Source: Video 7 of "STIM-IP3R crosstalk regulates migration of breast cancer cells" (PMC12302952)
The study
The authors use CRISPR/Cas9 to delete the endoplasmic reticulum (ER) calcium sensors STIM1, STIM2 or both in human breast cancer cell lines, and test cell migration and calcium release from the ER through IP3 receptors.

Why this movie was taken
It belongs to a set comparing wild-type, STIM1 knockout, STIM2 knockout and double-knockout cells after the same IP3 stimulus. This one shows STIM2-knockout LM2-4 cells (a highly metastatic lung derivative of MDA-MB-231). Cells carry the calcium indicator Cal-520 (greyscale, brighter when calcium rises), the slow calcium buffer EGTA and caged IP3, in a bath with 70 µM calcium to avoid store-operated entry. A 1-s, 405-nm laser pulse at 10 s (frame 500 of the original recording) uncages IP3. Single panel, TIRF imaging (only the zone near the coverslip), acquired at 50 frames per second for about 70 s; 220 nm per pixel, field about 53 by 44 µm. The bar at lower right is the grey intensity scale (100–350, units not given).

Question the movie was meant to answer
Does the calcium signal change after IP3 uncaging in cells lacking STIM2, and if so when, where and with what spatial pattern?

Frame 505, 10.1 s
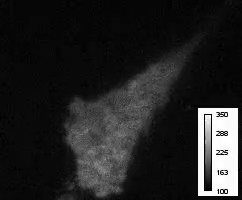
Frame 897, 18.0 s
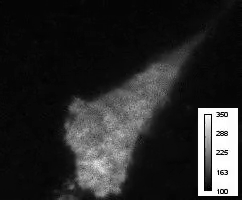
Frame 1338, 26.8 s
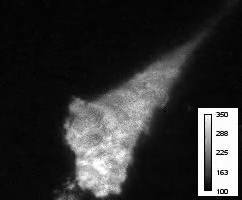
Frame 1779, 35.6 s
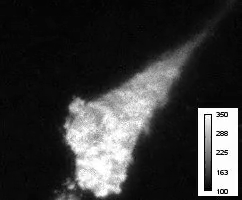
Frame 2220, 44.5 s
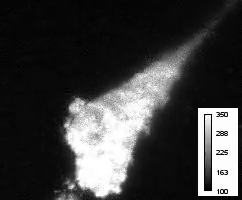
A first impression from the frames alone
A 1-s IP3 pulse drives a calcium rise lasting about 30 s, with no wave and no relaxation between puffs. Frames: Cal-520 climbs nearly steadily from the flash to a broad peak at about 40-49 s, while each puff lasts about a quarter of a second and no front crosses the cell. Known: in HEK cells diffuse release can sustain the global signal after puffs wane (PMC7253181), and some caged analogues release a slowly degraded IP3. Inference: most of the rise probably comes from release too scattered to see, from slow filling of EGTA, or from impaired clearance. Such a slow integrating rise would set a graded cell-wide calcium level without regenerative waves. The notes cannot say which process sets the 30-s time scale.

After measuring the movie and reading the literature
Slow, cell-wide calcium rise after IP3 pulse
After a one-second pulse of light that releases the messenger IP3, calcium near the base of one cancer cell lacking STIM2 climbs almost in a straight line for about 30 seconds across the whole cell, a response the paper itself plots and attributes mainly to scattered release rather than to visible calcium puffs.

What could not be tested comes first: the movie set has no cell without caged IP3, no varied EGTA, no SERCA block, no ER calcium signal and no raw data. The cause of the rise is therefore inference.

What is seen, in 1 of 1 LM2-4 STIM2-knockout cells, is real. Cal-520 signal rises from the flash and climbs almost linearly for about 30 s. Up to a third of cell pixels clip near the peak, but pixels below display maximum show the same shape: a peak of 3.75 F/F0 at 47 s, within 95% from 39 to 51 s, then a fall to about 3.1. A line explains 99.6% of the variance from 12 to 38 s and 0 of 25 one-second steps is negative. The flash step is 11% of the rise.

No strong wave crosses the cell. All 75 blocks are raised at 11.3-12.3 s and half-rise times spread over about 1 s. Injected fronts of 0.6 F0 are recovered, weaker ones are not. The rise is not perfectly uniform: the body rises faster than the process. Puffs mostly fill one 120-ms sample, shorter than the reader said, in line with Fig. S4.

In other movies the background rises in 5 of 5, but the full pattern is clear in only 2 of 5, LM2-4 S1KO and the D76A rescue. It is small in WT and dKO, and in the other STIM2 knockout (MDA-MB-231) 45% of a small change is the flash step. So I claim nothing for STIM2 loss in general.

The best explanation is sustained receptor release into an EGTA-buffered, slowly cleared cytosol. The paper's no-cage control is nearly flat, and ci-IP3 yields a metabolically stable product, so the stimulus probably outlasts the flash. Whether release is diffuse or from puffs is not settled here. Strong puffs persist to 40 s and wane as the rise ends, with a signal mass 0.38-0.65 of the rise; yet that ratio falls while the slope does not, and S1KO rises as steeply with 0.07-0.22.

The source paper already contains the finding. Fig. 5H, K, L and Fig. S5G plot the slow S2KO rise, its broad peak and falling puff release; the text assigns it to diffuse release and Fig. 7 builds it into the model. PMC7253181 reports the two release modes in HEK cells. What is left as new, a front test and a possible puff share in one cell, is minor.

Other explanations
1) Summed puffs carry most of the rise, about 15%. For: puff rate falls as the rise ends, mass ratio 0.38-0.65. Against: the ratio falls from 0.64 to 0.38 while the slope goes from 0.078 to 0.102 F0/s; it is only 0.07-0.22 in S1KO, which rises as steeply; Fig. 5L shows puff release declining during the rise; puffs contribute little in HEK cells.
2) Slow EGTA filling or slow clearance alone sets the 30-s scale, about 5%. For: slow fall after the peak (3.73 to 3.26 from 48 to 60 s); without EGTA the mean response peaks about 10 s after the flash (Fig. 4C). Against: that is another cell line and imaging mode; S1KO rises faster under the same loading (Fig. 5K). It may well contribute to the main explanation.
3) Weak or fast regenerative front, about 3%. For: body leads process (rho 0.86), apparent 33 µm/s. Against: all blocks raised by 11.3-12.3 s, R2 only 0.32, strong fronts excluded.
4) Flash, focus or display artefact, about 2%. For: the flash step and clipping. Against: the step is 11% of the rise, shape kept in unsaturated pixels, flat background, nearly flat no-cage control.

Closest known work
Nearest: PMC12302952 (source; opened). Same cells and protocol; plots the slow rise and assigns it to diffuse release. Left over: front test and timing spread in one cell.
PMC7253181 (opened): HEK cells, Cal520, ci-IP3 giving i-IP3, TIRF; global signals sustained by diffuse release, puffs a small contribution; small slow responses keep puffs throughout a prolonged rise; with EGTA puffs still stop before the peak. Differs: cell type, no STIM manipulation.
PMC9971896 (opened in passages): ci-IP3 with EGTA and TIRF; EGTA restrains global propagation. Differs: puff properties, not the slow rise.
PMC8302619, PMC6127726, PMC5702060: search openings only, not opened.

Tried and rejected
Display saturation as cause of the plateau: rejected with unsaturated pixels. Illumination or background drift: about 1 grey level. Duplicate frames: none. Otsu masks caught the colour bar in three movies; discarded, masks redone. A 0.25 F0 puff threshold fired heavily before the flash in four movies; dropped for 0.4-0.5 in the main movie, where the inverted control is low. First puff mass ratio (0.6-1.65) clipped noise at zero; replaced by the null-corrected one. Wave test: weak injected fronts missed; the D76A plane fit (2.8 µm/s, R2 0.76) is not read as a wave because two cells share the mask. My earlier statement that the rise repeats in 5 of 5 movies was too broad and is narrowed to 2 of 5 for the full pattern.

